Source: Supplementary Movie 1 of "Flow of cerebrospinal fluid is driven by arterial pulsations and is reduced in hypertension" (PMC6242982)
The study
The authors use two-photon microscopy through a sealed cranial window in anaesthetised C57BL/6 mice to study CSF in the perivascular spaces (PVSs) beside surface (pial) arteries, cortical branches of the middle cerebral artery, and ask what moves it and how it is affected by blood pressure.

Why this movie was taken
Much earlier work on these spaces used fixed tissue, so the authors filmed one field while a live mouse was perfusion-fixed. Green is Texas Red-dextran (2,000 kDa) injected into the cisterna magna, a CSF tracer; red is FITC-dextran inside the blood vessels (display colours are swapped relative to the dyes). Phosphate-buffered saline, then 4% paraformaldehyde, is infused through an arterial catheter; the saline may also have carried a vessel-labelling lectin. Single panel with a printed clock, 0.0 to 9.2 min; when each infusion starts is not given here. Scale bar 30 µm.

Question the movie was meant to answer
Do the size and shape of the PVS, and the position and movement of the CSF tracer, stay the same during perfusion-fixation, or do they change?

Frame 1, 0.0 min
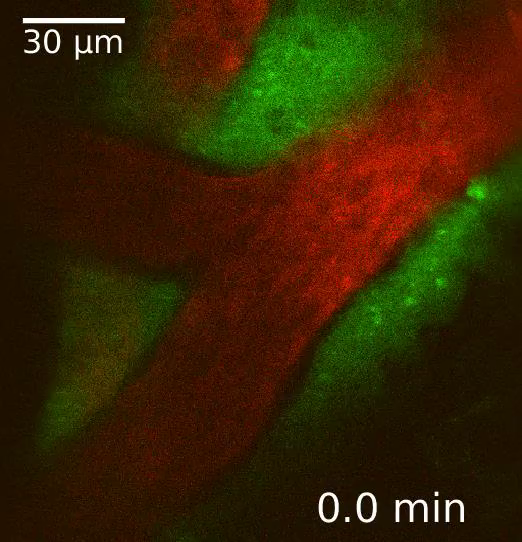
A pial artery, a cortical branch of the middle cerebral artery, forks here on the brain surface, with CSF-filled perivascular spaces running beside it. FITC-dextran fills the lumen, about 35 to 40 µm across in the trunk. The thin dark band between blood and CSF tracer is probably the unlabelled wall, mainly smooth muscle and endothelium, which sets the vessel's calibre. Outside it, the 2,000 kDa dextran marks the PVS, open and roughly 20 µm wide along the trunk's outer flank, and broader in the fork and on the opposite side. The tracer has reached these spaces from the cisterna magna and stops sharply at the wall, as expected of a molecule too large to cross it easily. Bright puncta may be perivascular macrophages that have taken up tracer, or aggregates; small dark patches may be cells excluding it. Another blood-filled vessel borders the upper space.

In living mice, arterial pulsation is thought to help drive CSF along these spaces, and the space depends on vessel calibre and pressure. Replacing blood with saline and then fixative removes or alters all of these, so the experiment asks whether the PVS survives. At this moment the lumen holds labelled plasma and the PVS is wide and tracer-filled, consistent with the living state; one frame cannot show flow.

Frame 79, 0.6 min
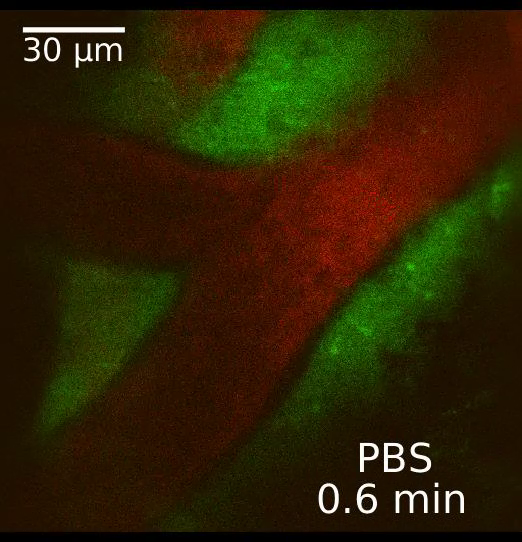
Saline has begun to replace the blood. FITC-dextran in the trunk starts to fade at about 0.35 min, several seconds before the PBS label appears at 0.5 min, so delivery may precede the label; the neighbouring vessel fades too. Until about 0.3 min the lumen shows dark streaks along its axis, probably blood cells smeared by flow during the scan. These fade into a smoother, dimmer lumen, as expected if saline dilutes both cells and plasma.

CSF is still moving forward, from the trunk toward the branches. In the outer PVS, puncta that can be followed drift downstream at roughly 0.3 to 0.7 µm/s. Upper-PVS puncta start near 2 µm/s and slow to below 1 µm/s by 0.6 min. Other work on these spaces in living mice reports about 19 µm/s (PMC7771676), so the trackable puncta may be slow ones near the borders, with faster ones lost between frames. Because many puncta travel with the CSF, they are particles rather than the resident macrophages I suggested. The slowing as blood is replaced fits a weakening cardiac drive, although pulsation is not resolved.

The PVS remains open and tracer-filled, so the start of washout has not emptied it. The large punctum on the outer wall moves several micrometres away from the fork, against the small puncta, so it may be tethered to the wall.

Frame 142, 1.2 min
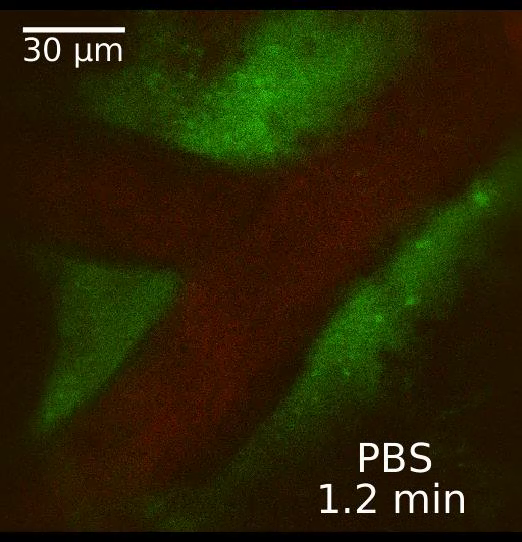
Saline now flushes most labelled plasma from the artery in separate surges. From about 0.7 min the lower branch alternately brightens and clears, with the interval shortening from about 7 s to 4 s, and the last surge arrives at 1.15 min. Each is probably a bolus of remaining blood pushed into the saline stream, perhaps by a slow, failing heartbeat; an infusion-pump or breathing rhythm is also possible. The artery has not collapsed, so perfusion pressure and wall stiffness still appear to hold it open.

The PVS also survives blood washout, but CSF movement is no longer the same on both flanks. In the outer PVS, puncta keep drifting downstream at about 0.3 to 0.6 µm/s, covering 10 to 20 µm. In the upper PVS, forward drift slows, stalls near 1.0 min and starts to turn back toward the trunk. Loss of arterial pulsation could remove the forward drive and let a small pressure difference set the direction in each space, but neither pulsation nor pressure is resolved here.

The outer-flank border shifts only slightly, with the large punctum returning several micrometres toward the fork. Tracer becomes clearer beside the neighbouring vessel, where it may be spreading as that vessel narrows, although a change of depth is possible.

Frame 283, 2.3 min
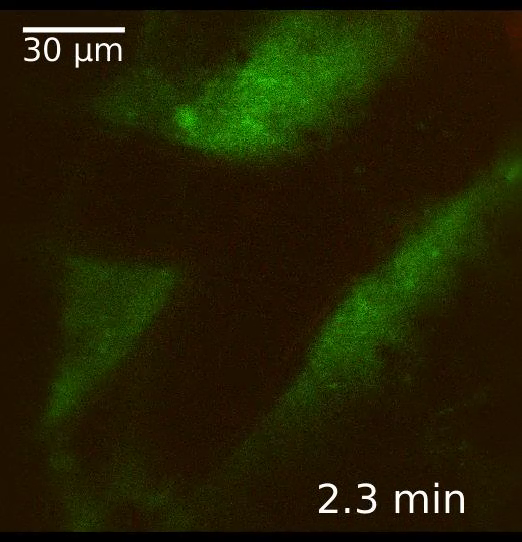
CSF transport now reverses on both sides of the trunk. In the upper PVS, puncta already move trunkward, and a large particle travels about 25 µm along the branch between 1.4 and 2.3 min, about 0.45 µm/s. In the outer PVS, puncta continue downstream until about 1.9 min, slow, and at 2.0 min turn together and move back up the trunk at roughly 0.6 to 0.9 µm/s; the large punctum on that wall joins them. The turn comes more than a minute after saline began and about a minute after the upper space, so it is probably a gradual shift in pressure balance rather than an immediate effect of losing blood. Tissue shift is less likely because the PVS borders move much less than the particles.

The saline clears the remaining plasma by about 1.25 min. A faint label then lines the inner face of the artery wall along both flanks and at the fork, which would fit an infused endothelial lectin or retained FITC-dextran. The trunk keeps its full tracer-free width, so neither marked constriction nor PVS collapse has occurred there.

Faint tracer now lies inside the former outline of the distal lower branch. That branch may have narrowed, or its PVS may have moved into the plane.

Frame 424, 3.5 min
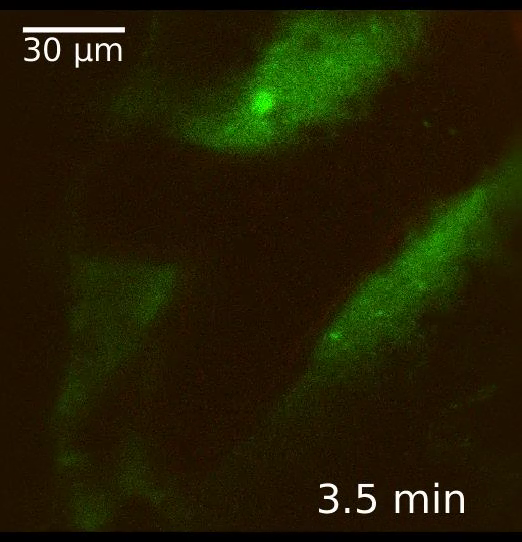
CSF on both flanks continues to move backward, toward the trunk. In the upper PVS the large particle covers about 18 µm between 2.3 and 2.9 min (roughly 0.5 µm/s), then slows and stops by about 3.3 min. Smaller puncta keep passing it at roughly 0.6 to 0.9 µm/s, so the flow has not run down; the particle has probably lodged on tissue. In the outer PVS many puncta travel trunkward together at about 0.6 µm/s, slowing toward 0.3 µm/s by the end.

Tracer redistributes with this backflow. It thins in the fork pocket and in the downstream tails of both flanking spaces, while the trunk segments stay bright. This fits CSF draining back along the artery, although a focus change could add to the dimming.

The upper PVS loses several micrometres at its downstream end and outer border. Its artery-facing border also withdraws near the fork, so the tracer-free zone there widens from about 46 to 50 µm. Gross collapse is still absent, but the spaces now appear to be starting to shrink, perhaps as fluid leaves them or as the artery or surrounding tissue swells. Nothing here shows whether fixative has arrived.

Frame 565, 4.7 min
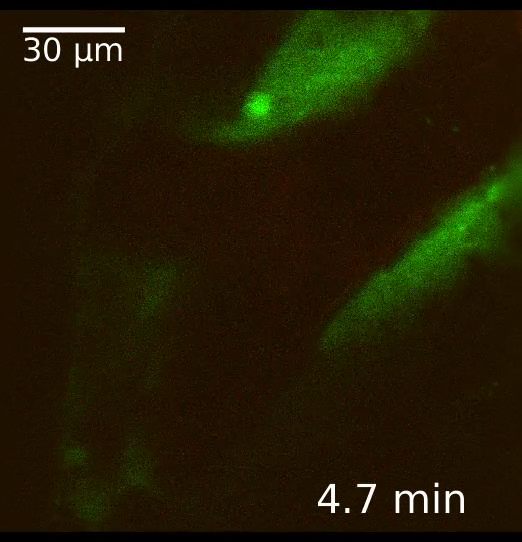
The perivascular spaces are shrinking from their downstream ends, and the backward CSF flow speeds up sharply. In the outer PVS, the punctum near the tip creeps trunkward by roughly 10 µm between 3.5 and 4.1 min, about 0.3 µm/s. From about 4.15 min other puncta run up the space at 2 to 4 µm/s, and after 4.4 min the net backward displacement is probably 8 to 10 µm/s. The upper-PVS flow remains trunkward at about 1 to 2 µm/s past the lodged particle, so lodging did not report an end to flow.

The fork pocket loses most of its tracer, while the trunk segment of the outer PVS brightens along its wall-facing side. Photobleaching alone would not explain this pattern, but CSF retreating toward the trunk would. The upper PVS narrows to a thin downstream tip and its artery-facing border withdraws. The tracer-free zone around the trunk therefore widens by several micrometres, so the artery is not visibly constricting here.

The lumen also changes. From about 4.3 min a weak vascular signal enters the left branch and fork and stays sharply bounded against a dark pocket in the trunk. This is probably remnant labelled plasma returning, or weakly fluorescent infusate; its stationary edge suggests saline flow in the lumen has become sluggish. Falling pressure could link the two changes, but none is recorded, and fixative arrival is unmarked.

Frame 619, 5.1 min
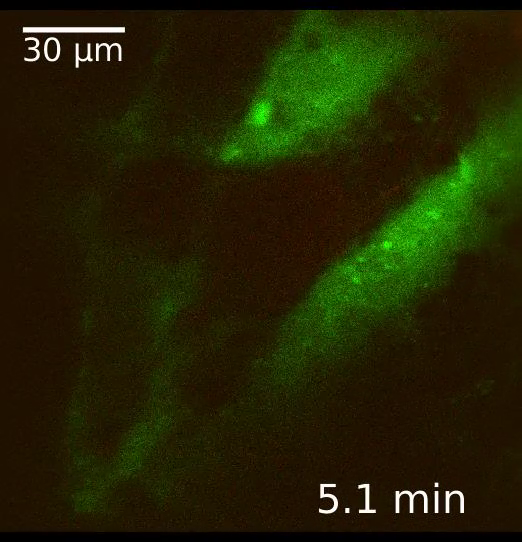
The artery now appears to constrict abruptly, and CSF refills the space it gives up. Until about 4.9 min the PVSs are still thinning. From 4.95 min the borders facing the artery move inward on both sides of the trunk, and within about 8 s the tracer-free zone falls from roughly 45 to about 30 µm. Opposite movements rule out simple sideways drift, and the lodged particle moves only a few micrometres. The weak signal in the lumen fills the dark trunk pocket as the zone narrows. The change starts at the fork and lower branch one to two seconds before the upstream trunk. There, tracer spreads as a strip inside the former outline of the lower branch, which has therefore narrowed or been covered by its PVS.

The outer PVS widens and its tip advances about 20 µm downstream. Upper-PVS puncta turn from trunkward to downstream, so the retreat has reversed. In living mice, periarterial spaces likewise shrink when arteries dilate (PMC12927245). The earlier shrinkage was partly reversible, which favours the fuller artery compressing the PVS over lasting tissue encroachment.

The trigger is not visible. A pressure drop or elastic recoil would fit the sluggish lumen. Smooth muscle could contract in early fixative, although none is labelled yet, or in a spreading depolarization of the unperfused cortex, which in mice constricts arterioles and widens their PVSs (PMC10390554). A focus shift could add to the newly visible tracer.

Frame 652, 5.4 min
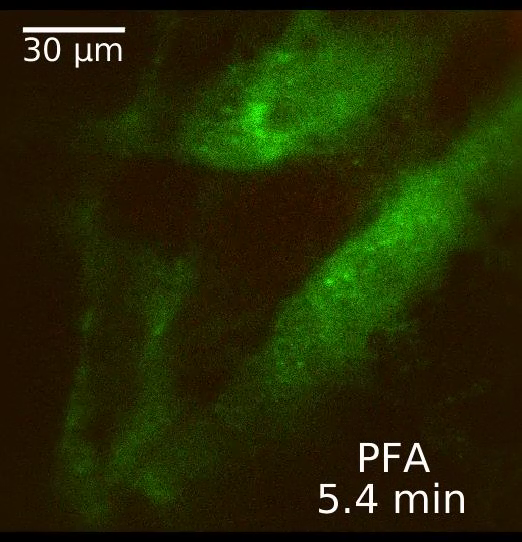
The artery finishes narrowing by about 5.2 min and then holds, about half its former tracer-free width: mid-trunk it falls from 28 to 22 µm and stays there. Haze from the CSF tracer bridges the upstream trunk, probably fluid above or below the thinner vessel. Both flanking spaces extend their tips roughly 15 to 20 µm further downstream. Tracer also strengthens in the fork and within the former outline of the lower branch.

Filling is not a simple return to normal flow. In the upper PVS a punctum runs about 13 µm trunkward between 5.2 and 5.35 min, then stops and begins to turn back, while tracer or particles gather beside the lodged particle around a dark patch that is probably a cell excluding dextran. Puncta in the outer PVS move too fast or change too much to follow. The CSF therefore seems to slosh into the space the artery vacates rather than resume steady forward transport.

The PFA label first appears at 5.2 min, when narrowing is almost complete. Washout preceded the PBS label by several seconds, so fixative could also have arrived before its label and made smooth muscle contract. A pressure drop while the infusions were switched, or a spreading depolarization, remains equally possible. The held, narrow state does not show that the wall is fixed.

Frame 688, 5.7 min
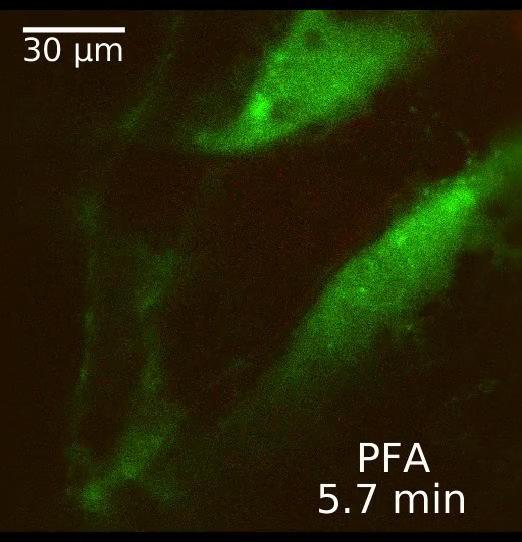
The artery re-expands under PFA and squeezes CSF out of the spaces it had just refilled. After about 5.45 min, and fastest toward 5.7 min, both PVS borders facing the trunk move outward. The mid-trunk tracer-free zone widens from roughly 23 to 37 µm and loses the hazy tracer that had bridged it. The lodged particle shifts only slightly, and opposite border movements argue against drift, although tilt or refocusing may contribute.

The particles show fluid leaving mainly downstream. In the upper PVS, puncta run along the artery-facing edge past the tip into the branch at about 2 µm/s. In the outer PVS, puncta move toward the lower branch at roughly 2 to 4 µm/s from 5.6 min, and a bright cluster appears to sweep down the space much faster at 5.5 min. Meanwhile the outer PVS narrows, its tip fades, and tracer brightens near the trunk, so tracer brightness and particle direction need not agree. Small puncta now line the trunk near the outer PVS, perhaps stranded on the vessel surface as fluid leaves. The lower-branch tracer dims but stays inside the branch's former outline, so recovery there is not evident.

A transient pressure dip followed by refilling as PFA flow resumes fits this reversal, though smooth muscle contracting and then relaxing would look similar. Either way, the wall is not yet rigidly fixed.

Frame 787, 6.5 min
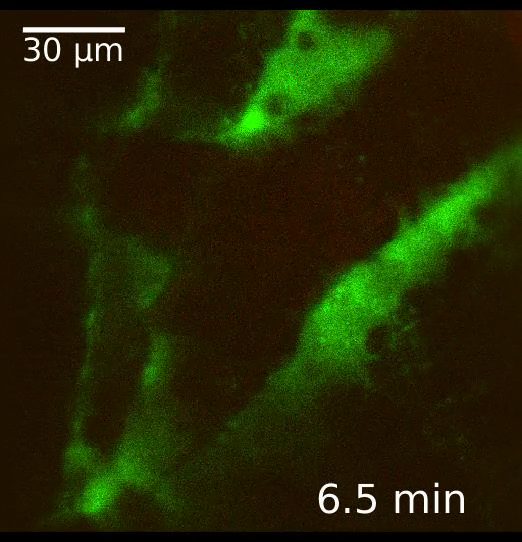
The artery completes its re-expansion by about 6.1 min, and CSF flow changes direction again. The upper PVS's artery-facing border retreats by roughly 4 to 5 µm, and the mid-trunk tracer-free zone reaches about 43 µm, close to its width before the dip. Near the fork it peaks at about 49 µm and then stops widening.

Puncta show the forward push running out. In the outer PVS they slide about 20 µm downstream between 5.75 and 6.05 min, slow to a stop, and then creep back trunkward at roughly 0.3 µm/s. In the upper PVS, particles at the tip move trunkward from 6.1 min and pile up against the lodged particle. The downstream phase fits fluid displaced by the refilling artery; the return suggests the weak backward gradient of the saline period persists once the wall stops moving.

The outer PVS loses width upstream, and a notch forms in its wall-facing border after about 6.2 min, so surrounding tissue may be swelling or deforming as fixative acts. Tracer brightens in the remaining outer PVS, its downstream tail, the fork pocket and within the lower branch's former outline, although puncta in the outer space are moving away from there. Sharper detail, including a rounded tracer-excluding patch that is probably a cell, suggests that a changing depth contributes.

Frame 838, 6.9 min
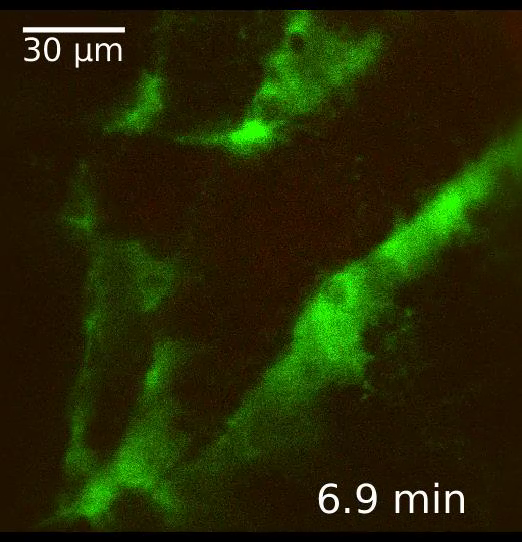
The perivascular spaces keep deforming under PFA, slowly, and the two flanks now diverge. The upper PVS thins: from about 6.7 min its tracer dims and becomes patchy, but its artery-facing border retreats by only about 2 to 3 µm. Dark gaps there are probably cells or connective-tissue strands becoming visible as the CSF layer gets shallower. A thin strip of tracer beside the lodged particle extends toward the fork, perhaps CSF displaced into a narrow cleft.

The outer PVS loses width on its tissue side, consistent with tissue encroachment, while its downstream tail brightens and widens. Tracer also becomes clearer in the fork and lower-branch spaces. The last puncta that can be followed, in the outer bulge, nevertheless creep slightly trunkward until about 6.7 min and then stall. The brightening downstream is therefore not clear evidence of flow toward the fork. Photobleaching cannot explain opposite changes, but tilt or a focus shift could, especially as a small tracer-excluding patch emerges inside the outer space. The puncta over the trunk barely move, so wholesale drift is small. Fixative has therefore not yet locked PVS shape or tracer position.

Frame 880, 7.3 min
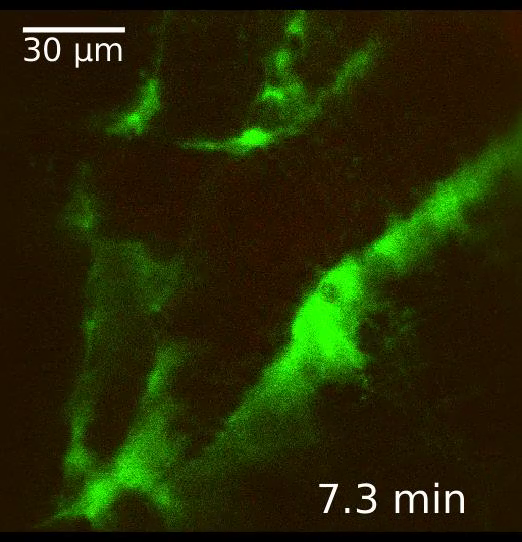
The two flanks of the trunk diverge further under PFA: the upper PVS largely empties, while CSF tracer in the outer PVS shifts into its middle. In the upper space, the interior darkens until thin strands remain along its two sides. Its artery-facing border barely moves, so this looks less like the artery widening than the fluid layer flattening, perhaps as its roof and floor come together, although a small change of depth could look similar.

In the outer PVS, the upstream segment brightens until about 7.1 min, then dims and thins, while the bulge farther downstream keeps brightening to the end. That sequence suggests tracer is being squeezed downstream and pooling in the bulge, beyond a narrow neck that also sharpens. No puncta can be followed to prove flow, but uniform bleaching cannot explain it. The tracer-excluding patch, probably a cell, seems to shrink as tracer fills in around it.

The spaces at the fork and the lower branch hardly change, so any late deformation is local. Uneven tissue swelling or stiffening under fixative is a likely cause.

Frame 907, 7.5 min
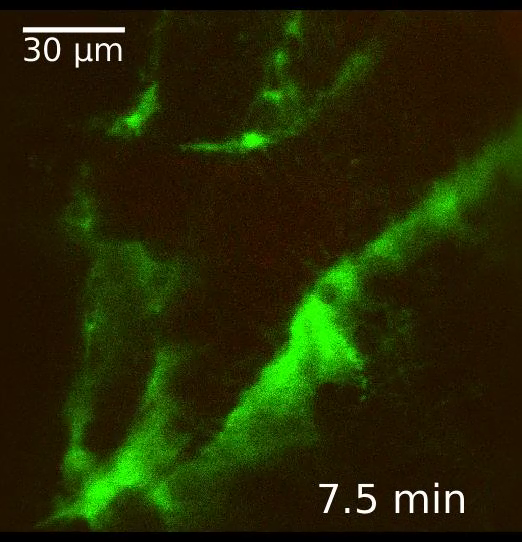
CSF tracer in the outer PVS keeps shifting downstream under PFA, now past the bulge and into the tail toward the fork. The upstream segment thins, mainly from its tissue side, and dims along with the upstream end of the bulge. Meanwhile the bright zone advances by roughly 10 to 20 µm down the tail, strongest along its artery-facing side. That border hardly moves, so the space beside the artery is not obviously widening there. This sequence fits fluid being squeezed out of the narrowing upstream part, probably by swelling or deforming tissue. Without trackable puncta, progressive tilt of the tissue through the focal plane remains a real alternative.

The tracer-excluding patch persists, so its shrinkage in my last note was not a lasting trend. A second dim cleft emerges within the bulge, perhaps a cell or strand exposed as the fluid thins.

The upper PVS fades a little more, while tracer in the fork and lower-branch spaces brightens slightly. Tracer position is therefore still not fixed.

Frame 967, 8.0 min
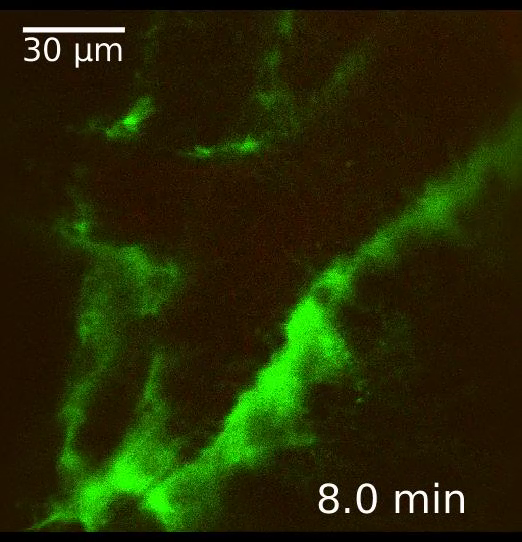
CSF tracer keeps shifting down the outer PVS toward the fork under PFA, and the space is breaking up as it does so. The bright zone advances gradually by roughly 15 to 20 µm along the tail's artery-facing side, and tracer strengthens where the tail nears the lower branch. Meanwhile the bulge thins on its tissue side, and from about 7.7 min a tracer-poor patch opens within the tail, edged by brighter strands. The upper PVS emptied with a similar pattern, so the fluid layer here is probably also flattening locally as tissue swells or stiffens, leaving fluid in narrower channels.

The upper PVS fades further, and its lodged particle dims and becomes patchy. The fork pocket brightens and its edges sharpen, so it no longer looks stable. Structures on both flanks shift together by about 1 to 3 µm, showing slight tissue drift; continued tilt through the focal plane could therefore explain part of this redistribution. The trunk's tracer-free outline barely changes, giving little sign of further arterial widening.

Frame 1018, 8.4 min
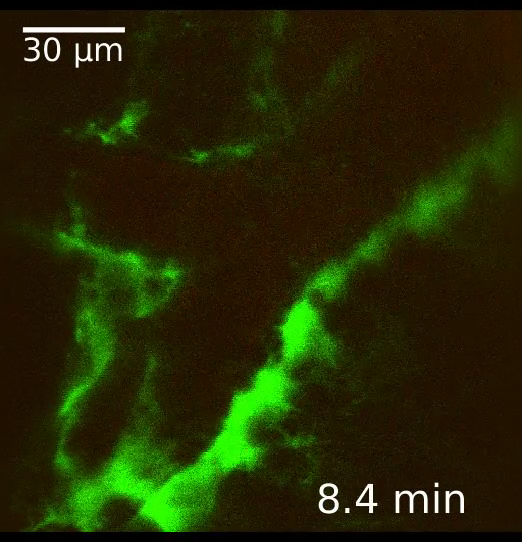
The outer PVS is breaking into a chain of tracer-filled pockets under PFA, and CSF tracer keeps shifting toward the fork. A notch on the artery-facing side, shallow at first, deepens from about 8.2 min until only a narrow bridge joins the bulge to the tail. The bulge's tissue-side flank dims, while the bright zone extends roughly 10 µm farther down the tail and its end near the lower branch brightens. The tracer-poor patch in the tail sharpens into a rounded gap, perhaps a cell, or tissue now touching across the flattened space.

The fork pocket and a strip beside the lower branch also brighten, but resolve into a mesh with small dark holes, probably cells or connective-tissue strands. Such sharpening on both flanks, with a shared drift of about 2 to 3 µm, strengthens the case that moving tissue is bringing new depths into focus. Tracer transport is therefore plausible but unproven. The upper PVS remains nearly empty, and the artery's tracer-free outline shows no clear calibre change.

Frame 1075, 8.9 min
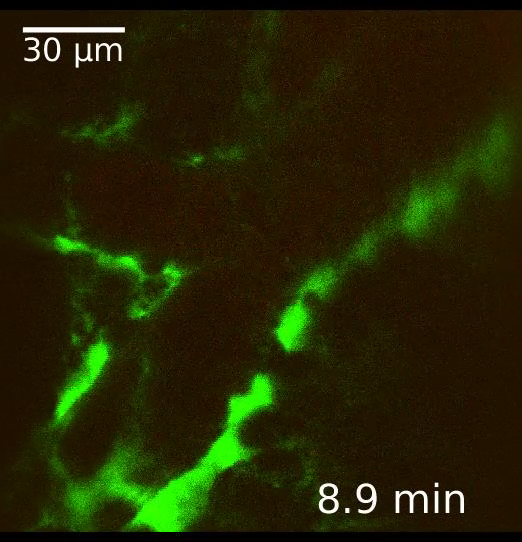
The outer PVS has now pinched into separate pockets under PFA, so its CSF tracer no longer forms one continuous column in this plane. The narrow bridge between bulge and tail thins to a thread and parts by about 8.6 min, and the gap then reaches roughly 10 µm. The bulge loses its remaining tissue-side flank, and the tail thins by several micrometres, also mainly on the tissue side, while its artery-facing border barely moves. Tissue swelling or stiffening against the vessel fits this better than arterial widening.

The fork space breaks up similarly: its diffuse filling drains to a rim and a small ring, while tracer beside the lower branch condenses into a bright, sharp-edged sliver. Fluid is probably being squeezed out or into residual clefts, possibly concentrating the large dextran left behind. Simple bleaching would not brighten one pocket. A depth change remains possible, given the 1 to 2 µm leftward tissue drift. The bright front no longer clearly advances, so local collapse now fits better than continuing downstream flow.

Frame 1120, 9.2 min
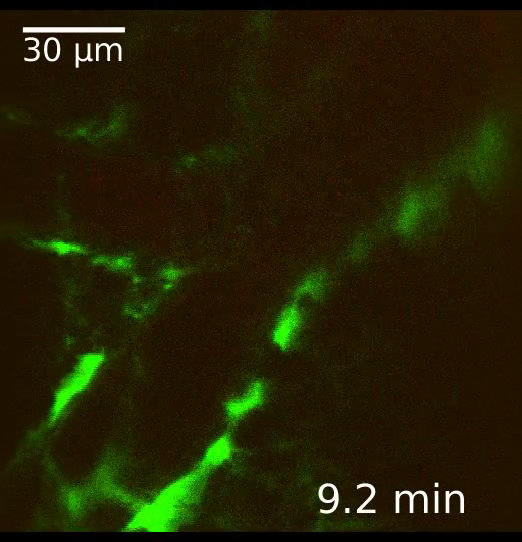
The perivascular spaces keep collapsing under PFA to the end of the recording. In the outer PVS, the tail pockets shrink by a few micrometres, again mainly on their tissue side, and the neck between two of them thins to a faint thread. The column upstream of the bulge dims and narrows, and the tracer ring at the fork breaks into separate puncta. No pocket clearly gains tracer, and the sliver beside the lower branch simply stays bright. This fits fluid films thinning out of residual clefts as tissue swells or stiffens, rather than CSF still flowing toward the fork. Because nearly everything fades while drifting together by roughly 1 to 3 µm, a depth change or bleaching probably contributes.

The open, continuous space roughly 20 µm wide in the living mouse is now a broken string of pockets, its tracer displaced. In this plane, perfusion-fixation preserved neither PVS shape nor tracer position, although a single plane cannot show how much volume was lost.

